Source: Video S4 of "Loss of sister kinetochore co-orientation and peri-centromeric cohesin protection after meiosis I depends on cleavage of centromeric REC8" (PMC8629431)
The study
The authors move spindle-chromosome complexes (SCCs) between mouse oocytes at different meiotic stages, and combine this with genetic manipulation, to ask what controls sister kinetochore orientation and protection of peri-centromeric cohesin.

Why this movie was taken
It tests the role of Separase, the protease that cleaves the cohesin subunit REC8. SCCs from donor oocytes were fused with wild-type metaphase I oocytes whose own chromosomes had been removed (MI cytoplasts). Four panels, labelled left to right by the transferred chromosomes: bivalents from Sep (+/+) control; bivalents from Sep (−/−), oocyte-specific Separase knockout; dyads from Sep (−/−)+SEP, given Separase mRNA; bivalents from Sep (−/−)+C2028S, given catalytically dead Separase and taken after first polar body extrusion. H2B-mCherry (magenta) marks chromosomes; eGFP-CENPC (green) marks kinetochores. Live confocal imaging; the methods give 26 z-sections 2 µm apart, every 15 min. No clock or scale bar is visible in the frames supplied.

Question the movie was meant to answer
How do the transferred chromosomes of each type behave and segregate, if at all, in a meiosis I cytoplasm, and does this depend on earlier Separase cleavage activity?

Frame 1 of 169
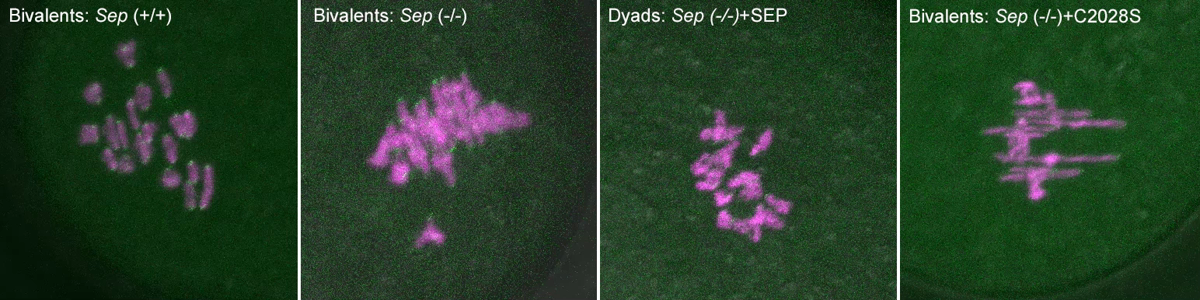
Each panel shows a wild-type meiosis I cytoplast, emptied of its own chromosomes and given a donor spindle with chromosomes. In a bivalent, chiasmata join two homologs, and REC8 cohesin along the sister arms holds those chiasmata in place. Normally sister kinetochores act as a unit facing one pole. APC/C activation then frees Separase, which cleaves arm REC8, while SGO2-PP2A protects peri-centromeric REC8. Homologs part and dyads remain, to split in meiosis II. The cytoplast should supply its own Separase, so what differs is whether the chromosomes met active Separase beforehand. If that exposure ends sister co-orientation and protection, dyads should split here, whereas uncleaved bivalents should still divide into dyads.

No segregation is visible yet. Control bivalents are not gathered into a tight plate, but many are rods lying parallel with CENPC foci at both ends, so their homologs probably already face opposite poles. Knockout bivalents crowd into a broad band with one outlier; CENPC foci cap chromosome tips on opposite sides of it, which suggests the same arrangement. The Separase-rescued dyads form a loose, irregular cluster. The C2028S bivalents are drawn into long threads along one axis, probably because spindle forces pull on homologs that inactive Separase could not release during the donor's first polar body extrusion.

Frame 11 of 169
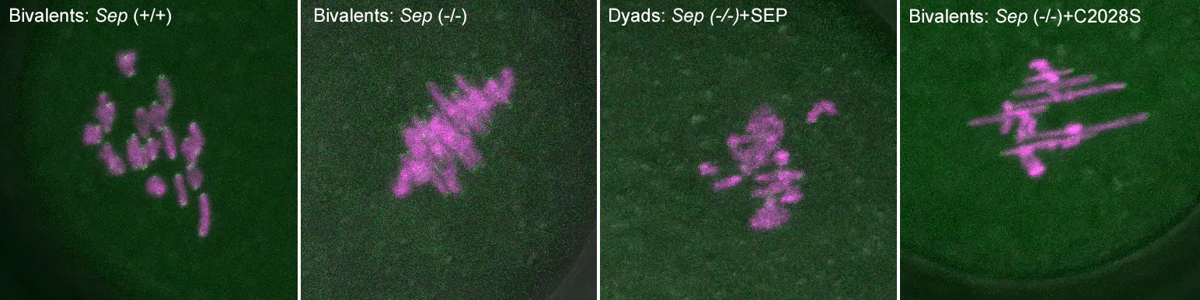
All four spindles are still in a prometaphase-to-metaphase state: chromosomes are repositioned, but no set has split into two masses. Knockout bivalents tighten into a more continuous oblique plate, and their outlier is no longer separate. It has probably congressed, which implies working kinetochore-microtubule attachments in the new cytoplasm, although it could also be hidden behind the plate. Control bivalents shift and turn but remain individually spread.

The Separase-rescued dyads rearrange most. One curved chromosome now lies well away from the cluster and small bodies sit off its opposite side. This fits dyads still seeking stable attachments. It is not evidence of sister separation, since a dyad seen end-on can look like a small single body.

The C2028S threads tilt together, as if the whole spindle turned, and stay taut or lengthen slightly. Their linkages therefore still resist spindle pulling, so the cytoplast's own Separase has probably not yet been released by APC/C.

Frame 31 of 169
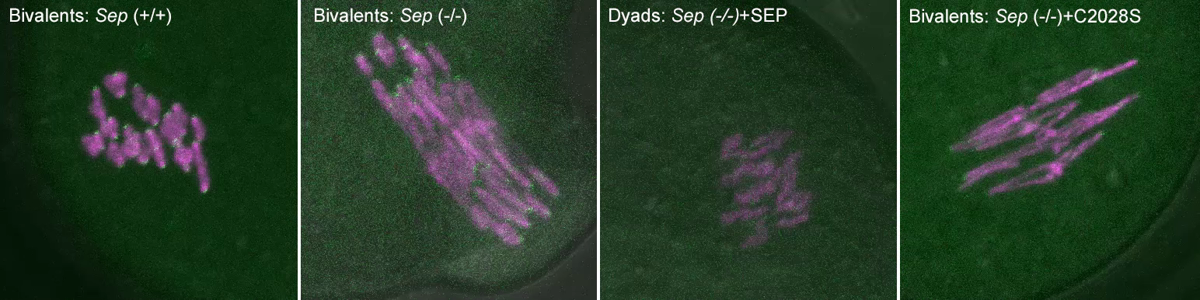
The knockout bivalents have probably entered anaphase I. They held a plate for most of the interval, then abruptly drew out into long parallel rods along the spindle axis, with CENPC foci at many outer ends and one end of the array near a bulging cortex. That speed suits APC/C activation releasing the cytoplast's Separase onto arm REC8. Chromatin still bridges the middle, so homologs may be only partly resolved, and complete disjunction is not yet shown.

The C2028S bivalents also change late: the compact bodies that sat among the threads are drawn out, leaving nearly all the chromatin in long, aligned strands. This could be early anaphase or further stretching of intact linkages, as no two masses have formed.

The Separase-rescued dyads gather their outlier and align into a compact array, so they have probably biorientated, but sister separation cannot be claimed. Control bivalents draw closer together yet remain compact and undivided, still before anaphase.

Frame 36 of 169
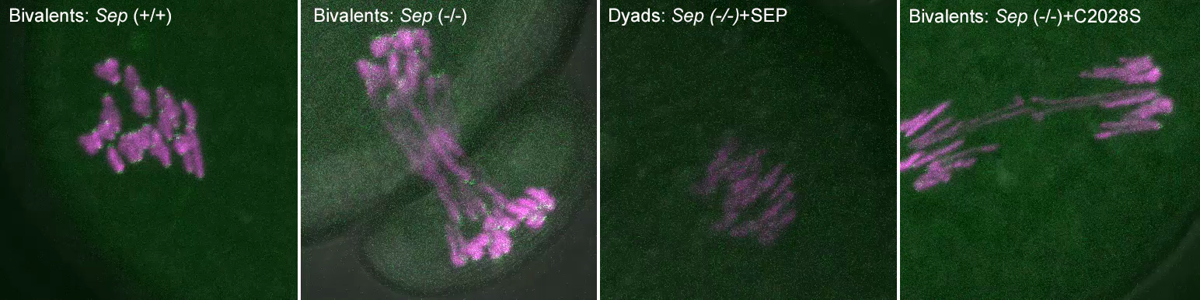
The cytoplast's own Separase has probably now acted in both knockout-derived bivalent sets, and their homologs are moving apart in anaphase I. The C2028S strands have parted into two widely spaced groups with tapered arms trailing toward the midzone, so the late stretching seen earlier was probably the start of anaphase. A thin, knotted chromatin strand still joins the groups, perhaps an arm linkage resolved late or entangled DNA.

The knockout bivalents have gathered into two compact polar masses, with CENPC foci on many chromosomes of the cortical one. That mass sits in a bulge, with a furrow forming between the two, as in polar body extrusion. Some chromatin and a few CENPC foci lag across the furrow, so disjunction is incomplete. The products are probably dyads, but sister pairing is not resolved here.

The Separase-rescued dyads have turned and lie more parallel without splitting, and control bivalents remain undivided. Both probably still await APC/C activation.

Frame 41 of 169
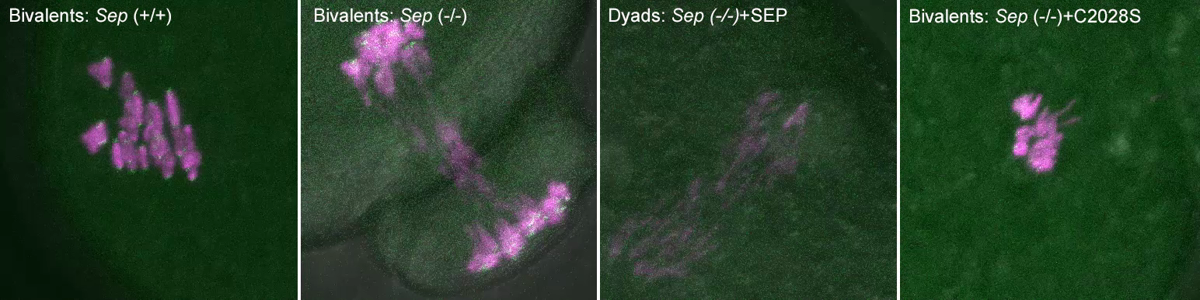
The Separase-rescued dyads have now entered anaphase, and their sister chromatids are probably being pulled apart in a meiosis I cytoplasm. Their compact, aligned array gives way to two groups of slender rods drawn out along the former chromosome axis, with a few strands still between them. Dyads have no chiasmata left to cut, so an orderly split implies bioriented sister kinetochores and cleavage of peri-centromeric REC8. This supports the idea that earlier Separase activity ended co-orientation and protection, although individual sisters cannot be traced here.

The knockout-derived masses move further apart, one against the cortex of the bulging polar body, while lagging chromatin thins but persists at the furrow. The C2028S chromosomes in view have drawn in their long arms and clumped, leaving only short threads. Their partner group is not visible, probably because it left the imaged field, so rejoining cannot be strictly excluded.

Control bivalents align more parallel, with two still outlying, but remain undivided.

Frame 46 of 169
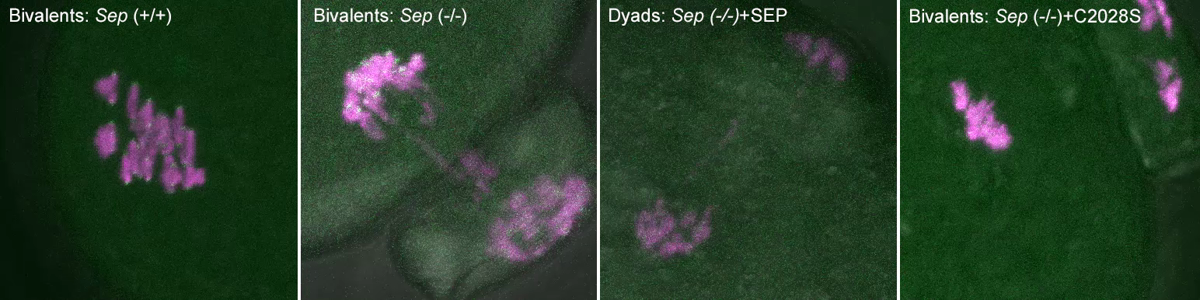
The Separase-rescued dyads have completed most of their anaphase. The two groups of stretched rods have shortened into compact sets, one against the cortex and one deep in the cytoplasm, with only a thin chromatin strand between them. Such a clean split without chiasmata strengthens the case that peri-centromeric REC8 was cleaved and that sisters had bioriented in a meiosis I cytoplasm, although individual sisters still cannot be followed.

The C2028S partner group is back in view beyond a membrane boundary, probably in a polar body, while the retained chromosomes have lost their trailing threads and clumped. This makes the rejoining I left open unlikely: homologs that catalytically dead Separase could not release have come apart here, probably through the cytoplast's own enzyme.

The knockout set inside the polar body loosens from a plate into a ring-like group, perhaps partly by turning, while lagging chromatin still straddles the furrow. Control bivalents jostle but remain undivided, so their cytoplast probably still lacks sufficient APC/C activity.

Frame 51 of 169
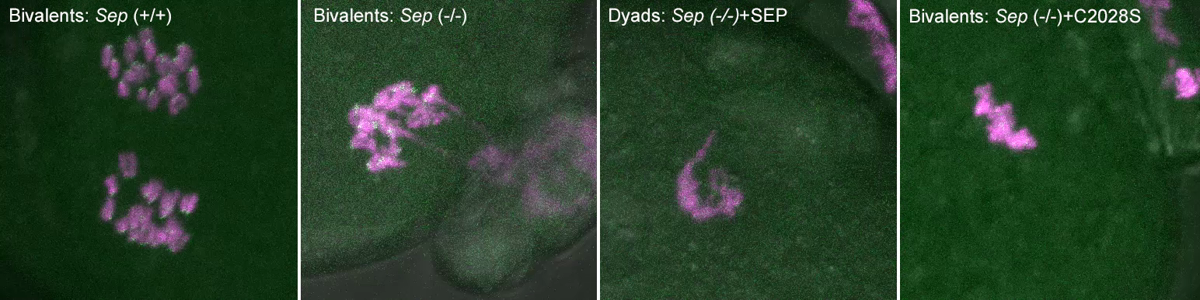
The control bivalents have now entered anaphase I, the last set to do so, and their homologs have moved apart abruptly, probably within about one imaging step. Two separate groups of short, compact chromosomes replace the undivided array, with CENPC foci on many pole-facing ends and no visible chromatin bridge. This fits APC/C releasing the cytoplast's Separase onto arm REC8 while sisters stay co-oriented and peri-centromeric REC8 stays protected. The products should be dyads, though sister pairs are not resolved. The clean split contrasts with the knockout set, where thin threads and lagging chromatin still reach the furrow, probably because its bivalents were stretched or entangled.

The Separase-rescued chromosomes sent to the cortex now lie beyond the cell boundary, probably in a polar body. The retained set curls into an arc with one tail toward the former midzone, perhaps the recoiled strand. The retained C2028S group stays clumped and has not rejoined its partner.

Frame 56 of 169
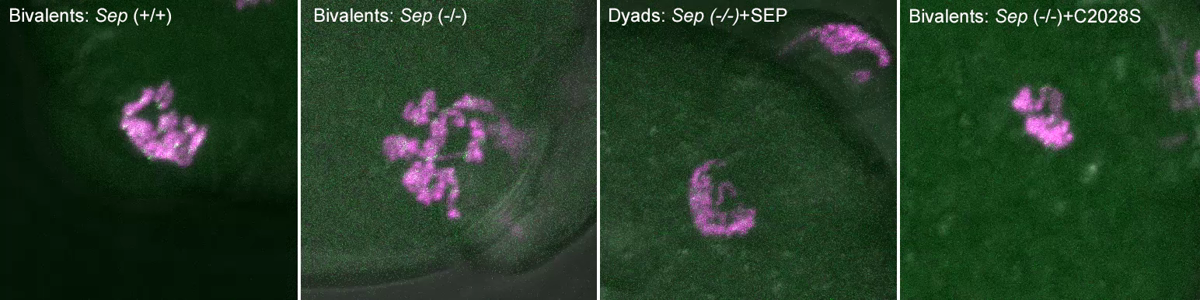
All four oocytes are now past segregation and their chromosomes remain condensed, as expected in an oocyte passing from meiosis I towards meiosis II without rebuilding nuclei. In the control, the cell has moved and the set bound for the polar body is in view: it has gathered from scattered bodies into a compact arc close to the cortex, with many CENPC foci along its outer, pole-facing side. Its partner, deeper in the oocyte, has almost left the view. No chromatin is seen between them, so this is probably late anaphase, with kinetochore fibres pulling the homologs to a shared pole.

The knockout set in the oocyte does the opposite, loosening into distinct chromosomes around an open centre, probably as the anaphase spindle gives way to a new one. A membrane boundary now separates it from the polar body side, and the threads that ran to the furrow are gone, though faint chromatin lingers beside the set.

The Separase-rescued set has drawn in its tail, supporting recoil of a stretched strand. Its partner lies in a clear polar body with one small detached piece. The C2028S set compacts further, with one looped arm, and has not rejoined its partner.

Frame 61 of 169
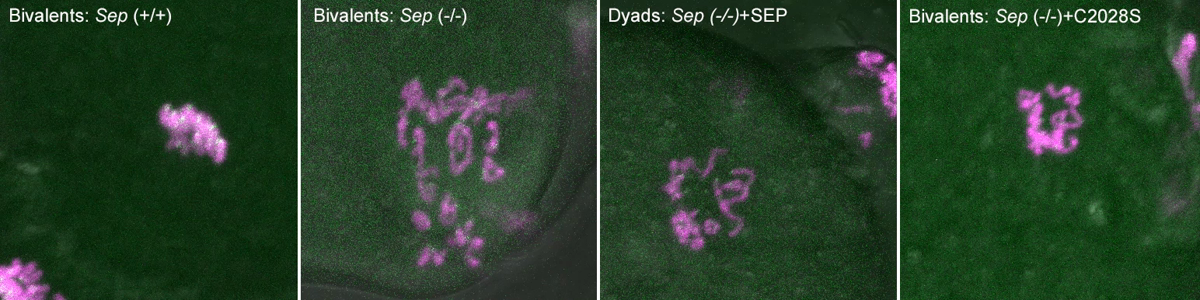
Three sets in the oocytes are probably leaving the anaphase spindle for a meiosis II-like prometaphase, staying condensed as they spread. The C2028S clump opens into a ring and the Separase-rescued arc into an open circle. Chromosomes in other mouse oocytes circle a young spindle in this way, though no spindle is labelled here.

The knockout-derived chromosomes disperse furthest, and several show looped or bent outlines. These would suit dyads with separated arms still joined near the centromere, but single folded chromatids can look similar. Many rescued chromosomes are slender rods, as expected of single sisters, which could not biorient stably without a partner.

The control remains in late anaphase, its two sets further apart and unbridged. The cell has moved again, so the set kept by the oocyte is now in full view as a compact mass, while the cortical set is cut off at the edge of view, with faint membrane folds near it. CENPC foci line the retained set's side away from its partner, supporting shared poleward pull on co-oriented sisters.

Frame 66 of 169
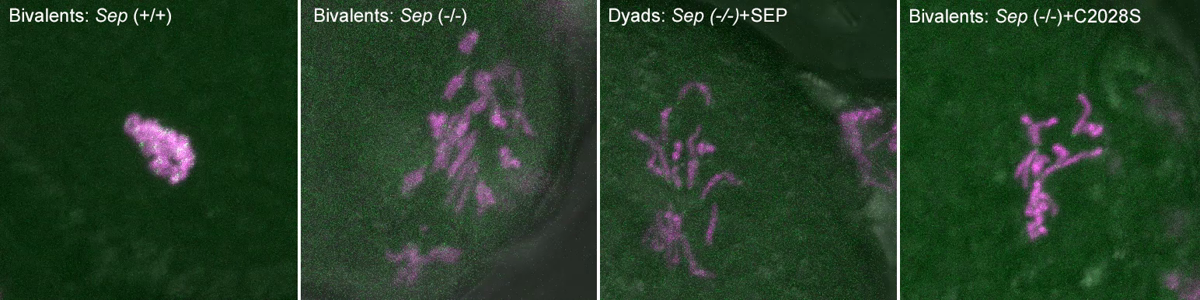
Three oocyte sets now seem to be captured by a forming meiosis II spindle, and what differs is how their chromosomes respond to it. The C2028S ring breaks open within about one imaging step, and several chromosomes take V- or Y-like shapes. Mouse centromeres sit near chromosome ends, so splayed arms meeting at one point suit dyads held by protected peri-centromeric REC8, although overlapping rods could mimic this. The knockout-derived chromosomes lose their loose circle and many stretch roughly parallel, as if pulled along a spindle axis, while one small group stays apart. Stretching suits paired sisters under opposing tension, but biorientation is not shown.

The Separase-rescued rods spread into a long, scattered array without a plate. This fits single sisters, which lack a partner to generate stable tension, though early prometaphase could look similar.

The control set turns into a compact oval with CENPC foci spread through it rather than along one face, so one-sided poleward pull is probably ending.

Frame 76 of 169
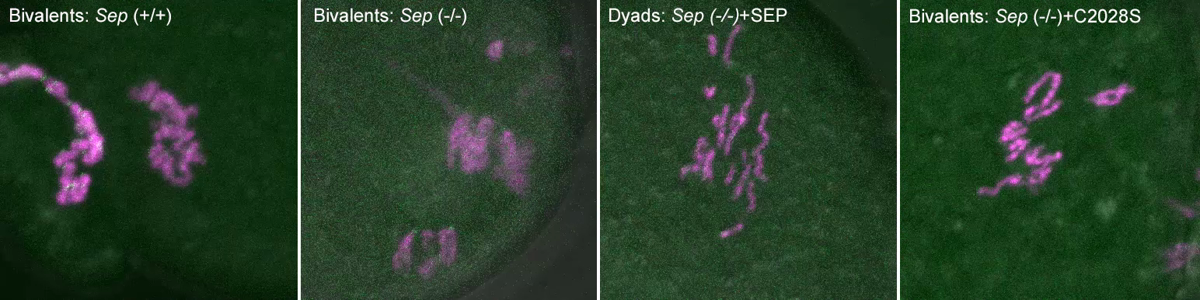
The oocyte sets now respond differently to what are probably meiosis II spindles. Most knockout-derived chromosomes draw in from their scattered array into two adjoining blocks of short, parallel rods, and the separate small group lines up the same way. Such plate-like order suits dyads whose linked sisters can come under balanced tension, although one chromosome still lies out and biorientation is not proven.

The C2028S chromosomes have no plate yet, but one bent chromosome opens into a long closed loop and the outlier into a small one. Paired chromatids still joined would look like this, supporting retained peri-centromeric cohesion, though a folded single chromatid could mimic it.

The Separase-rescued rods turn parallel, then stay staggered along that axis with stragglers beyond them. They are now only about two-thirds as wide as the dyads were before anaphase, as expected if each is one sister, though thinner packing could add to this. Both features favour single sisters, which can attach but not balance at an equator.

The control set kept by the oocyte loosens from a bright oval into a duller, textured mass of the same elongated outline, probably as its chromosomes leave the anaphase spindle. A brighter beaded chain comes into view beside it, inside a lobe set off by a cleft in the cell outline. This is probably the polar body set, so no new division has occurred.

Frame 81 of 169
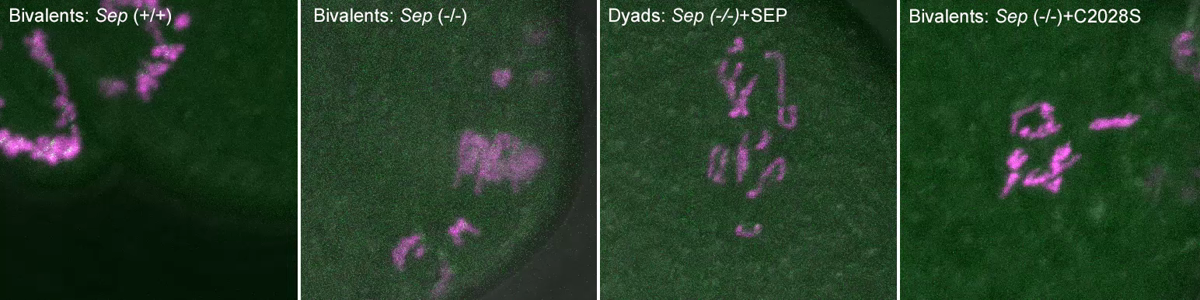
The knockout-derived chromosomes are probably biorienting on a meiosis II spindle. Their two adjoining blocks merge into one broad band of roughly parallel rods, as expected if linked sisters draw dyads to a shared equator. The separate small group instead loses its parallel order and bends into hooks, so its attachments are probably still unstable.

The Separase-rescued chromosomes remain dispersed along their axis, with loose clusters, a gap and stragglers rather than a plate. Continued failure to congress fits single sisters. However, several now form hairpins and one a narrow loop; these could be bent single chromatids, but some residual sister pairs cannot be excluded.

The C2028S outlier changes from a small loop to a straight rod, through sister arms closing or the chromosome turning edge-on. Its neighbours shift into short V-like shapes without a plate, consistent with joined sisters still seeking attachments.

In the control, a clear cleft now separates the polar body, whose chromosomes stay strung along its margin, from the oocyte, whose own chromosomes are loosening into separate bodies but are partly out of view. Both sets stay condensed and neither divides again.

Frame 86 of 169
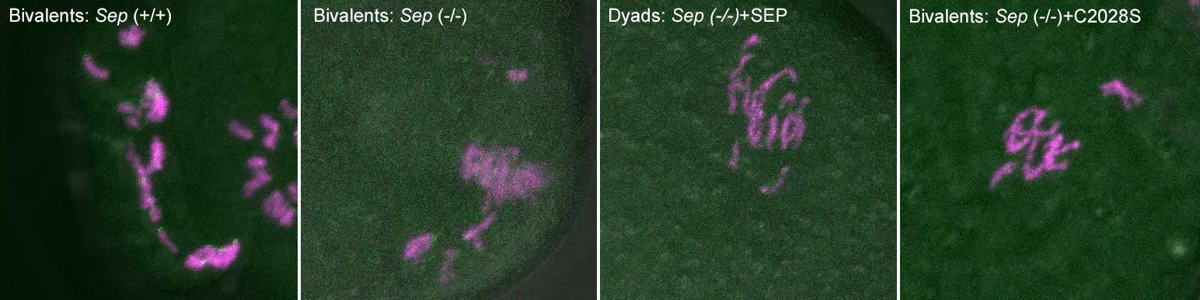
The C2028S outlier gives the clearest sign yet of joined sisters: its straight rod opens into a forked body with splayed arms. A dyad turning from edge-on would do this, favouring rotation as the reason it looked like a rod, although overlapping or folded chromatids remain possible. The other C2028S chromosomes draw into a tighter tangle, still without a plate.

The knockout-derived chromosomes keep their broad band, now slightly tilted, as expected of dyads held by balanced tension. One hooked chromosome straightens and points towards it, probably congressing, while others stay out.

The Separase-rescued chromosomes close their gap abruptly and cluster, several rods lying parallel with stragglers at both ends. Their failure to congress is therefore not absolute: single sisters may gather transiently, or residual pairs may be aligning.

The control set in the oocyte, only partly in view, has come apart into separate, compact bodies, some V- or Y-shaped, which suits dyads but is unresolved. The polar body set stays strung out as a chain and clumps around the margin of its cell. No second division is visible.

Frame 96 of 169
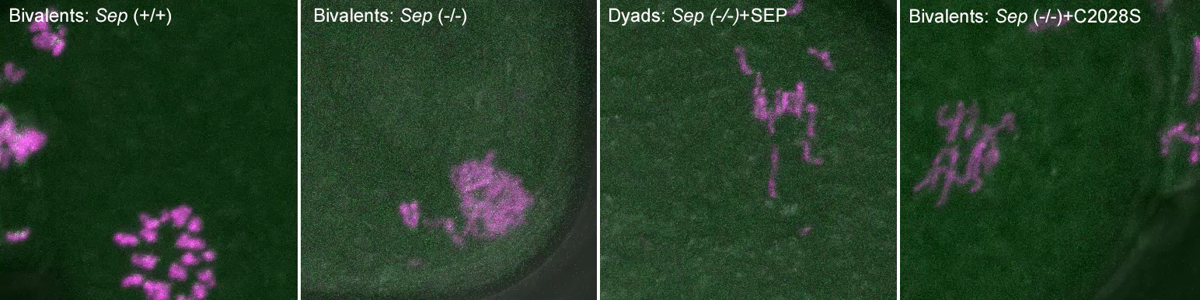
The control chromosomes kept by the oocyte are settling into an orderly set of well-separated, similarly compact bodies, several V-shaped, arranged around a partly open centre. Although the set is cut off at the edge of view, this is what dyads gathering on a meiosis II spindle seen near end-on would look like, and it suits a normal meiosis I. The polar body set, partly out of view, stays separate and clustered.

The Separase-rescued chromosomes briefly line up several parallel rods, then string out again along an axis with stragglers at both ends. Their earlier clustering was therefore transient, favouring single sisters that cannot hold balanced attachments over residual pairs aligning.

The knockout-derived band breaks up and regathers as a rounded, gapped mass, probably the plate turning toward face-on, though lost alignment is possible. The lone chromosome on its far side is no longer seen apart and has probably been gathered in, while the small group on the other side persists. The C2028S tangle opens into parallel rods and hairpins, and its outlier briefly shows two parallel strands, as joined sisters would. Probably a meiosis II spindle is orienting these dyads, but no stable plate has formed.

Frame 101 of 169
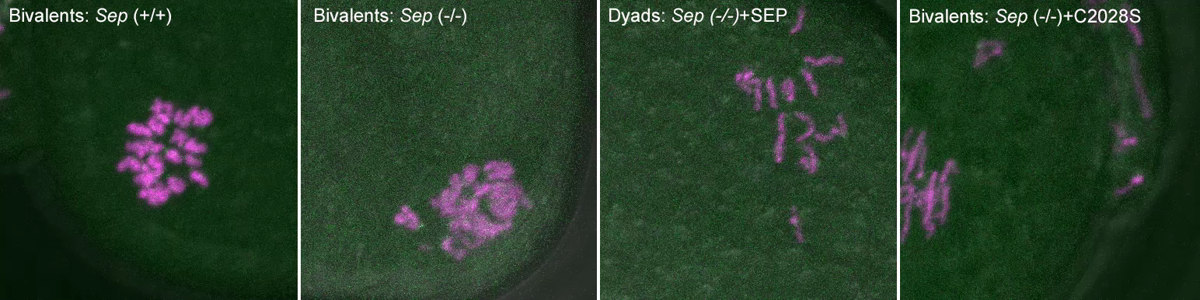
The C2028S chromosomes are probably coming under tension along a meiosis II spindle axis. Their tangle of rods and hairpins resolves into straighter, closely parallel rods, although the drifting cell takes some out of view. The outlier shifts with them and opens again into a small loop, as joined sister arms would.

The knockout-derived chromosomes now form a rounded ring with an open centre and blunt bodies around its rim. This favours a plate turned face-on over lost alignment, the alternative I left open. The stragglers nearest the mass appear to join its edge, while the small group stays apart, probably still uncongressed.

The Separase-rescued chromosomes separate further into individual rods. Some lie parallel, but wide gaps and far stragglers persist, again fitting single sisters without a partner to balance tension, though a few bent ones remain ambiguous.

The control set comes fully into view as about 19 compact bodies, close to the 20 dyads expected if homologs parted and sisters stayed joined; some touch, so the count is approximate. It remains undivided.

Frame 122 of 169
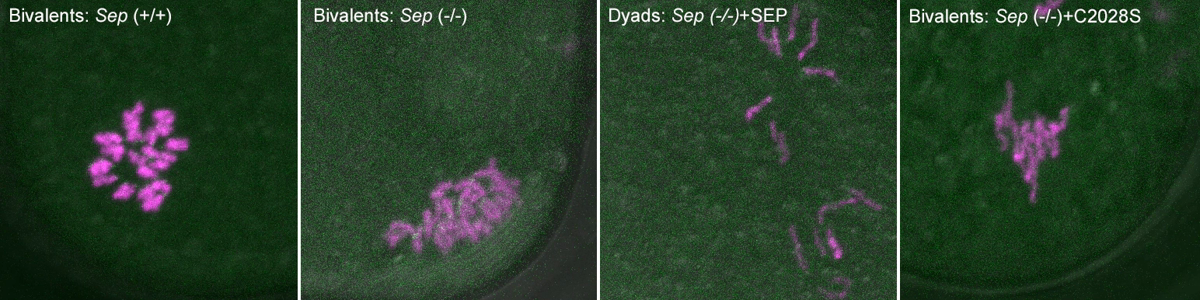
The knockout-derived chromosomes have probably completed congression in meiosis II. Their small outlying group is drawn into the main mass within about two imaging steps and stays there, leaving one continuous band along the cortex. This favours attached, linked sisters, although individual biorientation is still unresolved.

The Separase-rescued chromosomes diverge further: thin rods and a few bent ones disperse until a wide gap, with only two rods in it, separates groups running out of view at both ends. Persistent failure to form a plate, while the others gather, strengthens the reading of single sisters.

The C2028S chromosomes are back in view, first as long parallel rods, then as a tighter cluster with projecting arms. They are probably approaching an equator. A body cut off at the edge of view, well away from the cluster, is probably their outlier, still separate.

Control chromosomes shuffle from rows into a looser rosette of compact, often bilobed bodies. They stay undivided, as expected if EMI2 restrains APC/C during metaphase II arrest, known from other oocytes.

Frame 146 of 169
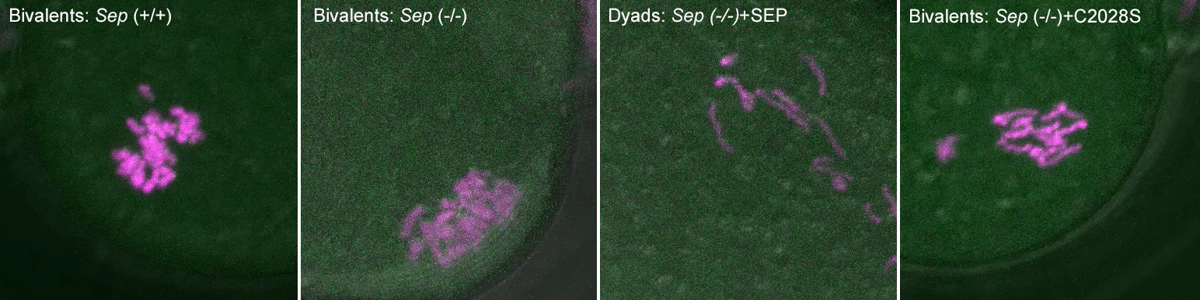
The knockout-derived chromosomes behave most like a metaphase II plate. Their band stays beside the cortex throughout, losing its trailing end and shuffling only slightly, without dividing. This suits dyads held under balanced tension in metaphase II arrest, though individual sister pairs remain unresolved.

The Separase-rescued rods keep changing places along a tilted axis, some briefly parallel, without forming a plate. Their prolonged dispersal beside the persistent knockout plate again favours single sisters, with a few bent or touching rods still ambiguous.

The C2028S chromosomes drift out of view for one imaging step and return with their outlier still separate. It opens into a small loop, then compacts. As the outlier and mass turn together, the tangle loosens into rods roughly aligned toward the outlier, which probably sits near a spindle pole. The approach to an equator I proposed has not yielded a stable plate.

Control dyads draw from a loose rosette into a dense, irregular mass, with one small body apart. The plate is probably tilting or rearranging; no second division is visible.

